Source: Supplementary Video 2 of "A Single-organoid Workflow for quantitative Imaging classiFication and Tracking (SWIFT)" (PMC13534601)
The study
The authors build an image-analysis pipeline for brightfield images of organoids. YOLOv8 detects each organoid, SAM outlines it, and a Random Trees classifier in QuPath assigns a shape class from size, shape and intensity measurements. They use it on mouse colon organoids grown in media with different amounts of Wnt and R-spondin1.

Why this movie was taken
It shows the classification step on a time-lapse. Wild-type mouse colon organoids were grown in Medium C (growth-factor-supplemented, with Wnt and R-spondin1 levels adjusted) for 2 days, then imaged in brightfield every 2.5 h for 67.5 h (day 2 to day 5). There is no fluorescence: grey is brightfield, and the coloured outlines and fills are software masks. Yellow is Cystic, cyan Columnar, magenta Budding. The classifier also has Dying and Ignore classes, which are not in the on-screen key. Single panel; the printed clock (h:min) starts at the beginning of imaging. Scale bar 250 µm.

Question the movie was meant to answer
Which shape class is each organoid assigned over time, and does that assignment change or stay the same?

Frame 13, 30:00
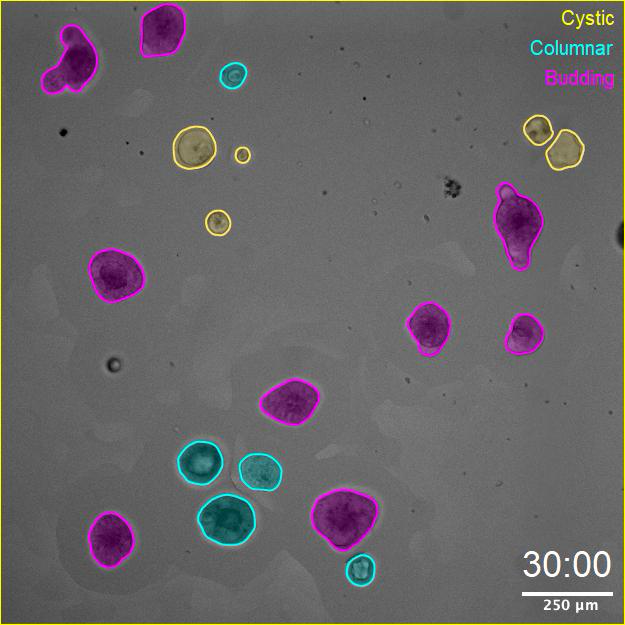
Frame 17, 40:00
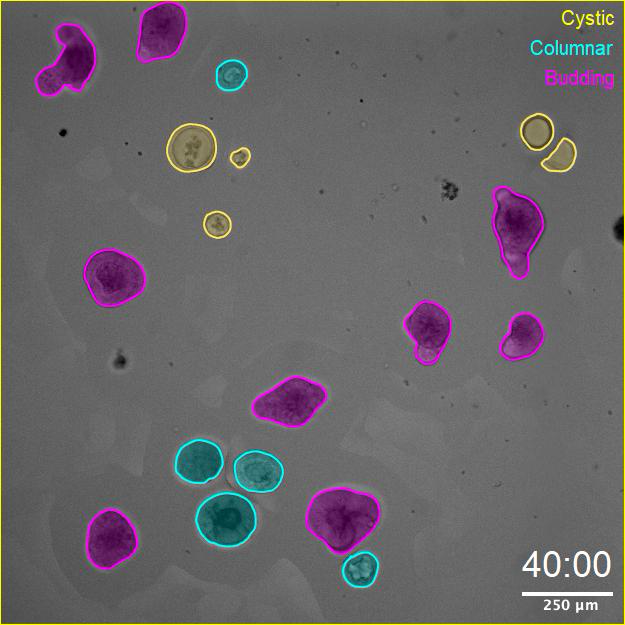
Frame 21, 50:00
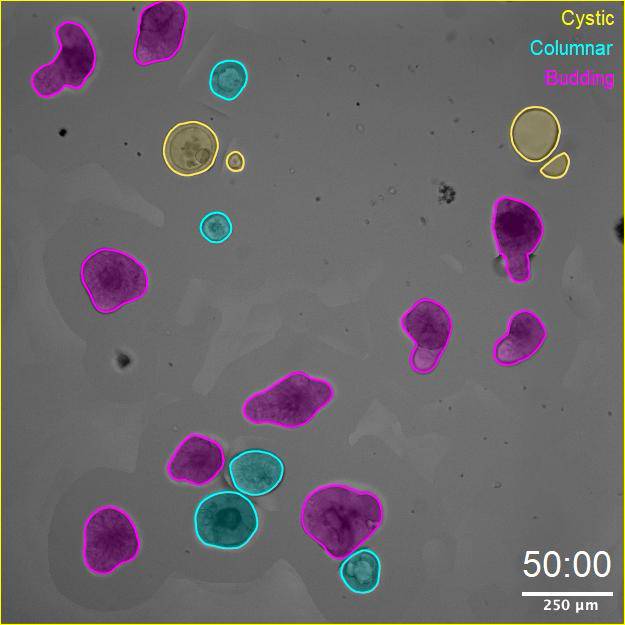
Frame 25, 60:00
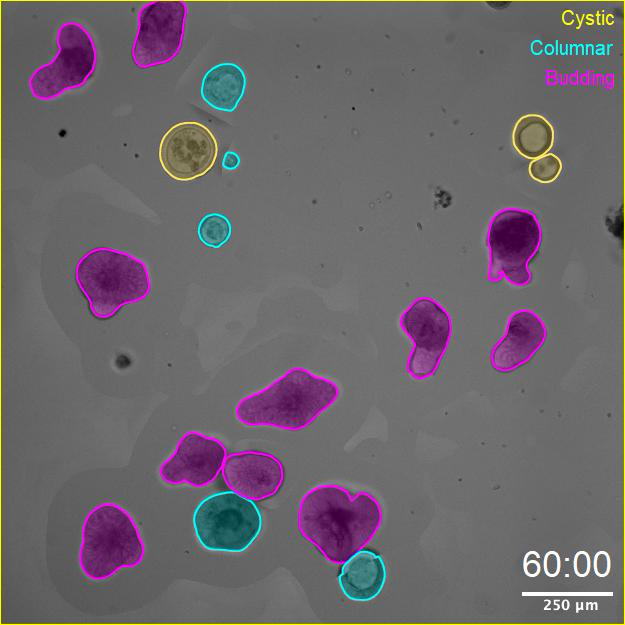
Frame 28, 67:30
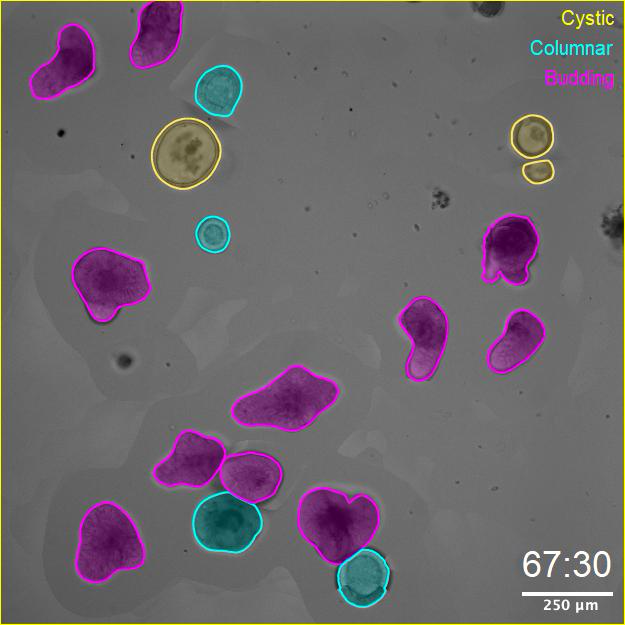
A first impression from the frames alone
Projections in separate organoids share a direction, mostly toward the bottom or lower left. Seen: the pale-capped organoid extends its finger downward, its smaller neighbour bends down-left, and the isolated former cyst forms its cap at its lower pole. The spindle and the former small cyst have a long or lobed end toward the lower left, and the top-edge organoid extends a lower-left corner. The angular organoid loses its upper tip and keeps its lower projection. I see no clear new necked bud pointing upward, although the spindle and former small cyst also have opposite corners. Crypt sites in isolated organoids are expected to be set by local symmetry breaking, so a shared direction would be surprising. Inference: a field-scale cue could bias where buds form or survive, such as a gradient of Wnt, R-spondin or nutrients, a tilt or stiffness gradient in the gel, or matrix strain. With about seven organoids, chance and selection remain serious alternatives.

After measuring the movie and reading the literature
Organoid buds and gel specks share a direction
In one field of mouse colon organoids, 7 of 8 organoids not touching a neighbour are lopsided toward the bottom or lower left, the same way that 19 of 22 tracked gel specks creep, but with one field and so few organoids chance is not excluded and no cause is shown.

The decisive tests cannot be run here: there is no second field, no three-dimensional stack and no gel motion beside each organoid. What follows concerns thirteen organoids in one field.

Colon organoids in uniform gel are expected to bud wherever their own symmetry happens to break. The first reader noticed that several here push buds toward the bottom or lower left. I outlined thirteen in every frame. Of the eight that touch no neighbour, seven end up lopsided within 60 degrees of the lower-left axis. Five of the six that took shape on camera do so. The isolated former cyst does not: its lower cap is smaller than its right-hand corner.

The bias is weaker than described. Projections of any size are split, 14 lower and 16 upper at the last frame, so upward projections do exist. Using whole outlines, directions are random at frame 1 (p 0.88), mostly aligned from frame 10 but not at frame 17 (p 0.14), and borderline at frame 28 (p 0.045). The eight isolated organoids give p 0.006, but I chose that subset afterwards, and dropping one organoid from the wider set can push p to 0.10. The six organoids the reader had not listed fail as a hold-out (p 0.78), although only two of them are isolated and clearly asymmetric, and both fit.

The unexpected result is in the gel. Of 22 specks followed throughout, 19 moved more than five pixels, all toward the lower left, by up to about 115 µm; three hardly moved. A moving stage would shift all equally, so creep or shear of the matrix is the simplest reading, though that is inferred. Its axis lies 8-21 degrees from the mean organoid direction.

Whether creep causes the bias is untested. Timing argues against simple dragging: bias is present at frame 14, when specks had moved a median of 2.5 pixels, and the pale-capped bud outruns the average speck while its body stays nearly still. A tilt present before recording could drive both. Two organoids had opposed buds from the start; both lose or shorten the upper one, but one of them is breaking down.

Chance and selection remain my leading account. The other movie shows the same field, and in a whole-well supplementary figure projections point many ways by eye. The paper does not discuss direction. Patterned gels (PMC9858500) and imposed Wnt gradients (PMC4839657) are known to orient crypts or colonoids; only an unplanned version would be new. The test is bud angle and speck creep measured together across many wells.

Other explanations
1. Gel tilt, shear or creep orients or leans the projections, about 30%. FOR: the two axes agree. Nearby specks move by different amounts along one line, as depth-dependent shear would give (inference; depth is not recorded). In 2 of 2 organoids with opposed buds at frame 1, the upper one shortens or is lost: top-left upper 2.25 to 1.78 R from frame 20 to 28, lower-left 2.26 to 2.43; angular upper 1.63 R, then gone. AGAINST: bias is present at frame 14, when specks had moved a median of only 2.5 px. The pale-cap tip moves about (-19,+30) px from frame 10 to 28 against a mean speck motion of (-9.5,+9.0) px by frame 28, with little body movement, so carriage is at most part. The angular organoid is breaking down, and its lower projection also shrinks (2.03 to 1.65 R). The spindle's opposite end does not shorten (1.54 to 1.58 R). Creep before recording cannot be seen.

2. Wnt/R-spondin or nutrient gradient, about 10%. FOR: colonoids polarise toward an imposed source (PMC4839657). AGAINST: none was imposed and no reporter was imaged.

3. Optical, projection or drift artefact, about 5%. FOR: images are extended-depth projections of 50 µm z-steps; the top-edge organoid is cut by the frame; some outlines jump. AGAINST: stage drift would move all specks equally and would not make necks; the shapes are visible in the raw grey. Interior brightness gradients share no single direction. Parallax is unlikely for 115 µm (inference).

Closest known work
Nearest opened: PMC9858500 (passages). Photopatterned shape change in a hydrogel raises the orientation order of crypts; unperturbed organoids give a random distribution. Same: an outside mechanical cue sets crypt direction. Differs: engineered and local.

PMC4839657 (opened, passages): mouse colonoids in an imposed Wnt-3a/R-spondin1 gradient; 92% of 24 have Sox9-EGFP oriented to the source. Differs: imposed gradient, reporter polarity rather than bud shape. It states that buds in ordinary culture project randomly outward.

PMC11322918 (opened, passages): aligned fibres dominate cell elongation in epithelial cysts in a device.

Abstract only: PMC13525618 (patterned gels direct crypt fission), PMC8115695 (plastic collagen deformation guides mammary branches), PMC6514079 (some chick organoids migrate through Matrigel).

Left as new, if real: an unplanned shared bias in ordinary Matrigel, alongside gel creep on nearly the same axis. I did not find that in eight searches.

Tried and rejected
First segmentation merged touching organoids and was replaced. Two speck-tracking attempts failed: one found none, one locked onto software boxes and organoid edges; only tracks that avoid overlays in every frame were kept. Interior brightness showed no usable common axis. Went against the reading: all projections, p 0.16-0.79 and 14 lower versus 16 upper at frame 28; axial test p 0.06-0.39; newly covered area, frame 10 to 28 p 0.058 and 14 to 28 p 0.096; hold-out p 0.78; set without top-left, pale-cap and right neighbour p 0.24; whole outline at frame 17 p 0.14; formed-on-camera set p 0.12 at frame 17. Many overlapping tests on the same organoids, uncorrected: p near 0.01 is only suggestive. Local gel motion was not compared with each organoid, because few specks lie beside them.

